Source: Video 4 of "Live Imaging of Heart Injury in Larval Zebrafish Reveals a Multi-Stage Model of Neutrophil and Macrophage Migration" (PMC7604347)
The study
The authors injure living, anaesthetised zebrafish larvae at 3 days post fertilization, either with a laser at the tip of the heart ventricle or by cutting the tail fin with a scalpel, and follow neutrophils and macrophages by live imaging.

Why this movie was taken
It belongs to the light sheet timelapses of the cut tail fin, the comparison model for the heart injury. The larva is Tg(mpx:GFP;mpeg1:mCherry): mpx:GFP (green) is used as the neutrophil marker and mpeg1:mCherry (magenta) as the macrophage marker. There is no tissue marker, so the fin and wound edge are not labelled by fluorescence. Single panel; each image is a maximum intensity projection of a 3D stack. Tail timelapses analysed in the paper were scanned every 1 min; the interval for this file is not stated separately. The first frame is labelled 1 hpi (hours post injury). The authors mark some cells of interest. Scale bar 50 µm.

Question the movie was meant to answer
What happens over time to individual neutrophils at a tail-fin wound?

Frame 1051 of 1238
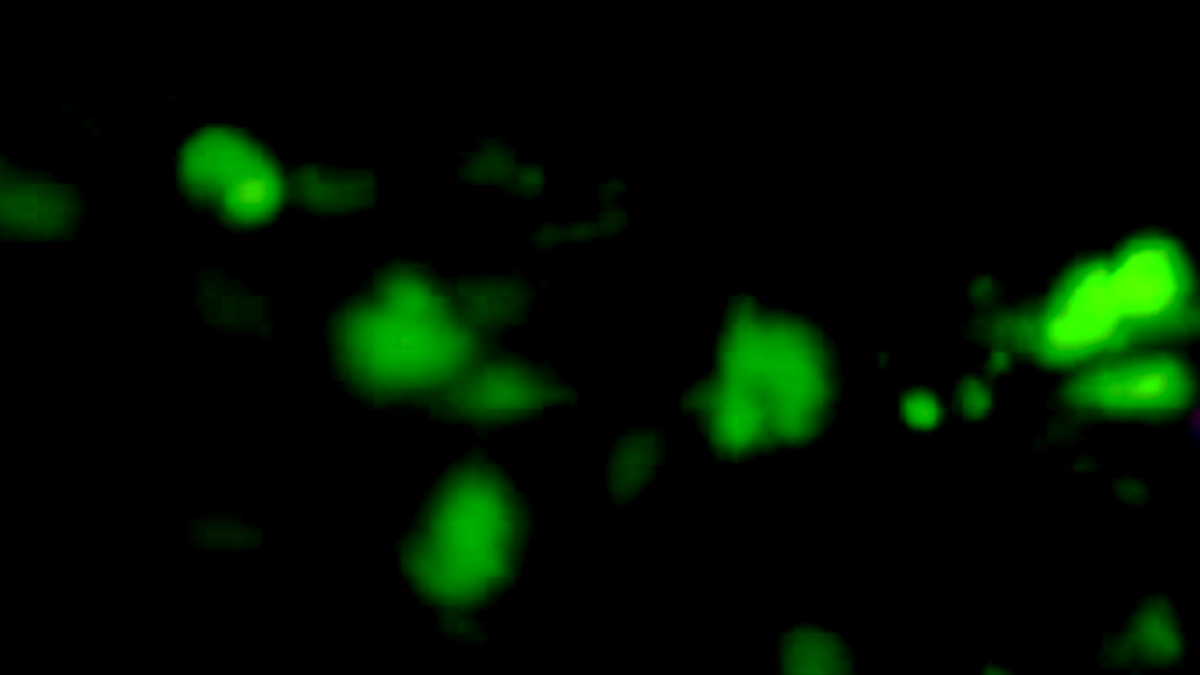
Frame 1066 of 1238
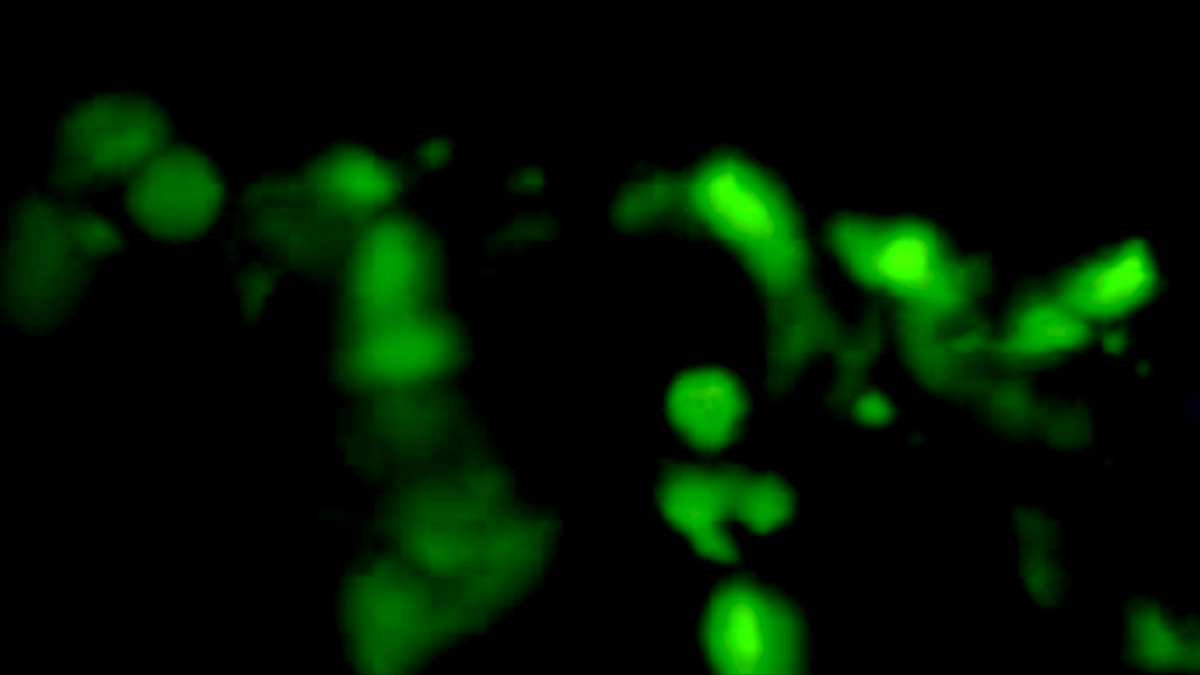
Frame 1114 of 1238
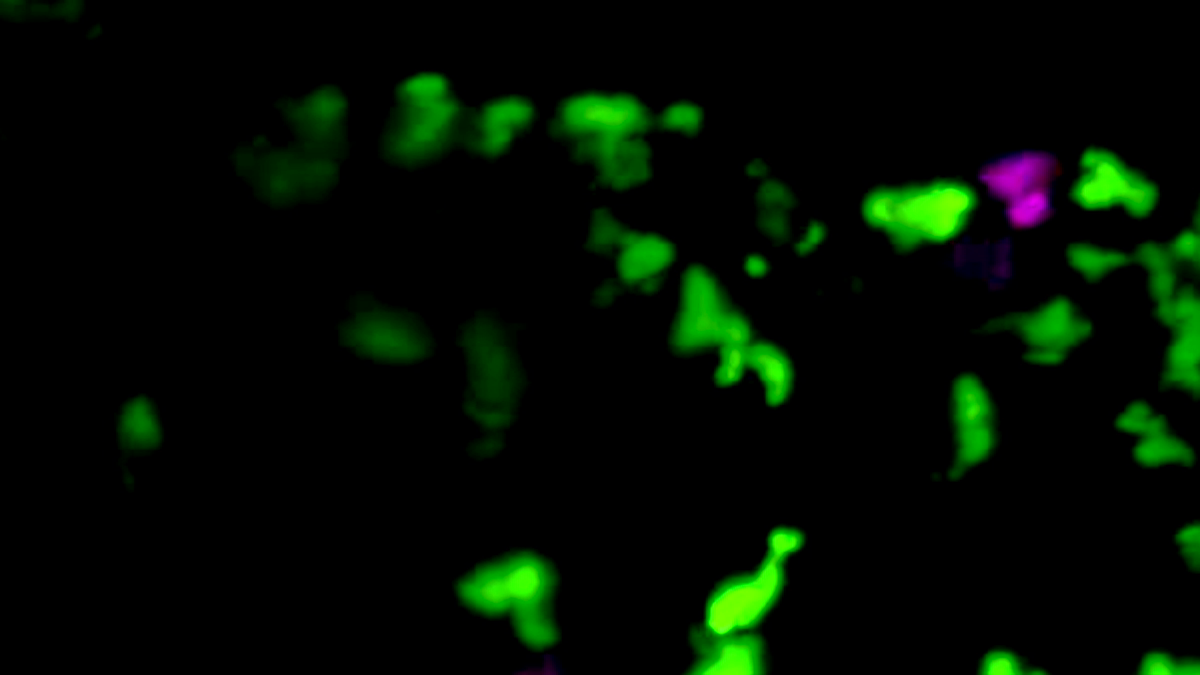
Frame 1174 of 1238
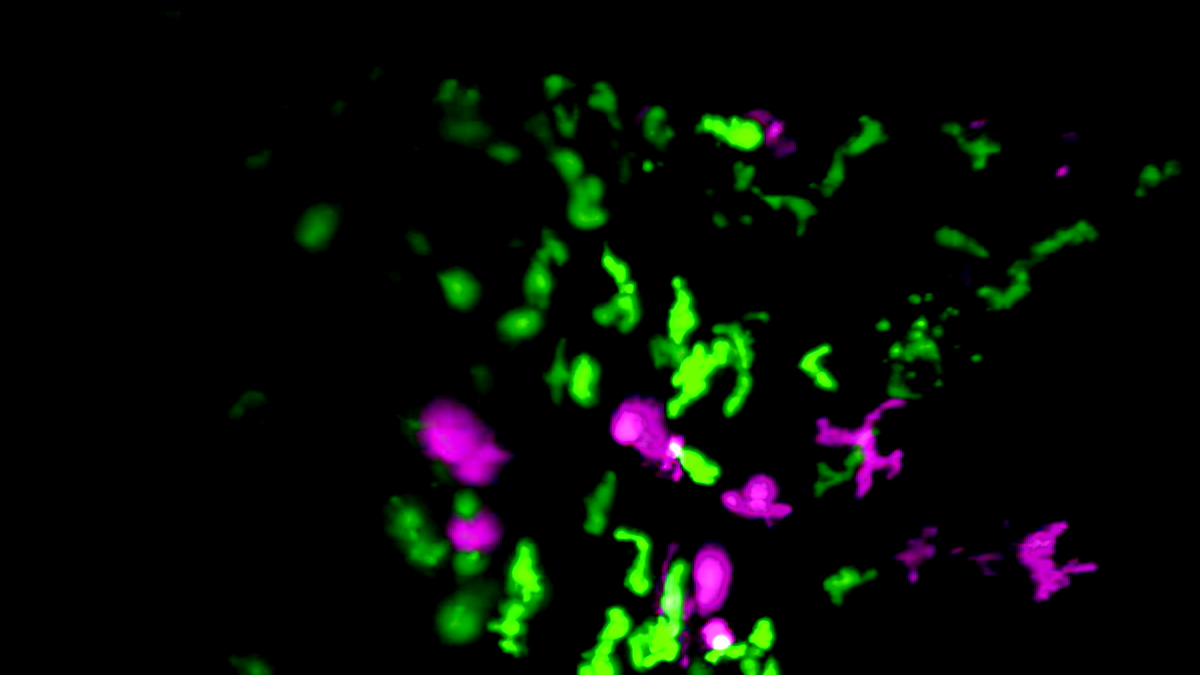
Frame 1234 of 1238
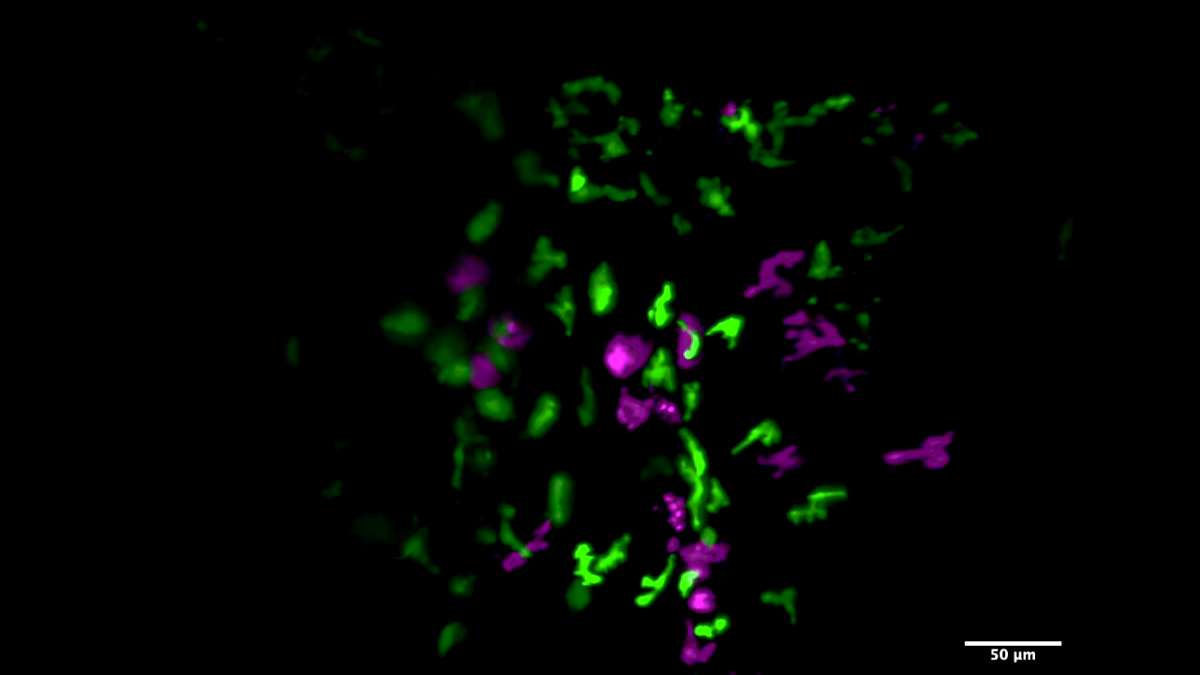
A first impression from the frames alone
A GFP-overlapping macrophage is crowded by neutrophils and ends as small mCherry beads. A cell followed almost in place first shows intense GFP over mCherry, then becomes knobbly among neutrophils, then appears as a cluster of small round mCherry pieces without GFP. Macrophage fragmentation after a neutrophil meal, or after contact with many neutrophils, would turn a clearing cell into new debris. Acid-stable mCherry in vesicles of a living macrophage could look alike.

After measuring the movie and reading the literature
Neutrophil-crowded macrophage turns into beads at fin wound
In a cut fish fin, one macrophage that stays in place among crowding neutrophils turns into a cluster of small beads and probably died, much as another macrophage of the same fish does in the authors' next movie.

The main limit comes first: nothing in these movies marks death or membranes, so neither the death of this cell nor engulfment by it can be tested.

What is seen concerns one macrophage. After the zoom-out is removed by registration, it stays within about 8 µm from frame 1177 to 1231. Its mCherry outline is compact at 1177 (solidity 0.92), lobed at 1186, compact again at 1192 (0.90), and from 1198 to 1228 lies in two to six pieces with solidity 0.51-0.68. GFP covers 30-91% of it until 1219 and 0-5% from 1222, and nearby neutrophil signal is highest at 1207-1216. The observation is real, except that the pieces appear before the GFP leaves.

Death with crowding neutrophils is the best reading, at about 60%. The authors label one dying macrophage in Video 5, and it shows the same order of overlap, crowding and break-up, with solidity falling from 0.95 to 0.09. That is the same larva (opening frames correlate at 0.998), so the pair is two cells in one animal, not a replicate.

Several measurements go against certainty. The cell regained a compact form once. In a census of every mCherry object over six acquisitions, three or more pieces were found in the target in three, but also in a knobbly neighbour in two and a branched macrophage in two; piece roundness separates the branched cell only. Immobility is not distinctive either. The mCherry area does not fall, early frames are saturated, and a second round macrophage vanished just above as target area rose. Vesicles in a living cell therefore keep about 28%. In Video 13, one macrophage that looked ragged moved on; Video 12 was too coarse to serve as a negative.

The proposed cause is not supported. The GFP changes shape as whole neutrophils pass, and a projection cannot separate cargo from a cell above or below. One overlapped and crowded neighbour stayed intact (solidity 0.86-0.95). Neutrophils drawn to a dying cell would look the same.

The source paper already states that a few macrophages die at the tail wound and shows one. Figures 2, 5, 6 and 7 do not show break-up. Related papers describe neutrophils gathering on dying neutrophils or necrotic cells. What is left is a second, unmarked, probable case, and an observation about crowding that the passages I read do not mention. A death reporter with optical sections, timed against first neutrophil contact, would decide it.

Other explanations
1. Living macrophage with stable mCherry in vesicles or lobes (about 28%). For: compact again at 1192, conserved area, early saturation, and the knobbly object with the same piece roundness. Against: pieces lie outside the main outline at three thresholds and no recovery from 1198 to 1231. In Video 13 the one ragged macrophage kept moving, so lasting beads in place differ from ordinary raggedness.
2. Dying co-positive neutrophil (about 5%). For: 14.4% of cells at tail wounds are co-positive. Against: the paper finds uniform colour in both channels; here GFP is patchy and the beads have 0.00-0.05 overlap.
3. Mixture or identity swap (about 5%). For: a round macrophage just above, (677,465), disappears between 1198 and 1201 while target area rises from 657 to 848 px. Against: the target was already in pieces at 1198 with the round cell intact.
4. Display, compression or zoom artefact (about 2%). Against: repeated frames register at 1.0 and neighbours stay smooth.

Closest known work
PMC7604347 (source, opened): nearest. It reports and shows macrophage death at this wound in the same larva (Video 5). Left over here: a second, unmarked cell, and the passages read do not mention neutrophils crowding the dying macrophage.
PMC8298094 (opened, passages): swarms form round a pioneer neutrophil at zebrafish wounds and neutrophils release fragments; the fragmenting cell is a neutrophil.
PMC7372224 (opened, passages): neutrophils contact propidium iodide-positive necrotic cells and swarm at laser wounds; the passages read do not call the dying cell a macrophage.
Other hits were seen as titles and openings only.

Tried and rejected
Cell travel: zoom effect, stationary after registration. GFP loss before fragmentation: rejected, pieces exist by 1198-1201 while overlap lasts to 1219. Signal fall at 1231: whole time point dimmer (99th percentile 172 against 215-255). Frame interval from decorrelation against Video 13: inconclusive (0.34-0.46 per acquisition against 0.68 at 1 min). Red channel for mCherry: displayed green carries red, so blue was used. Census for a death-specific shape measure: failed, other objects also score. Heart movie as negative control: not decisive.

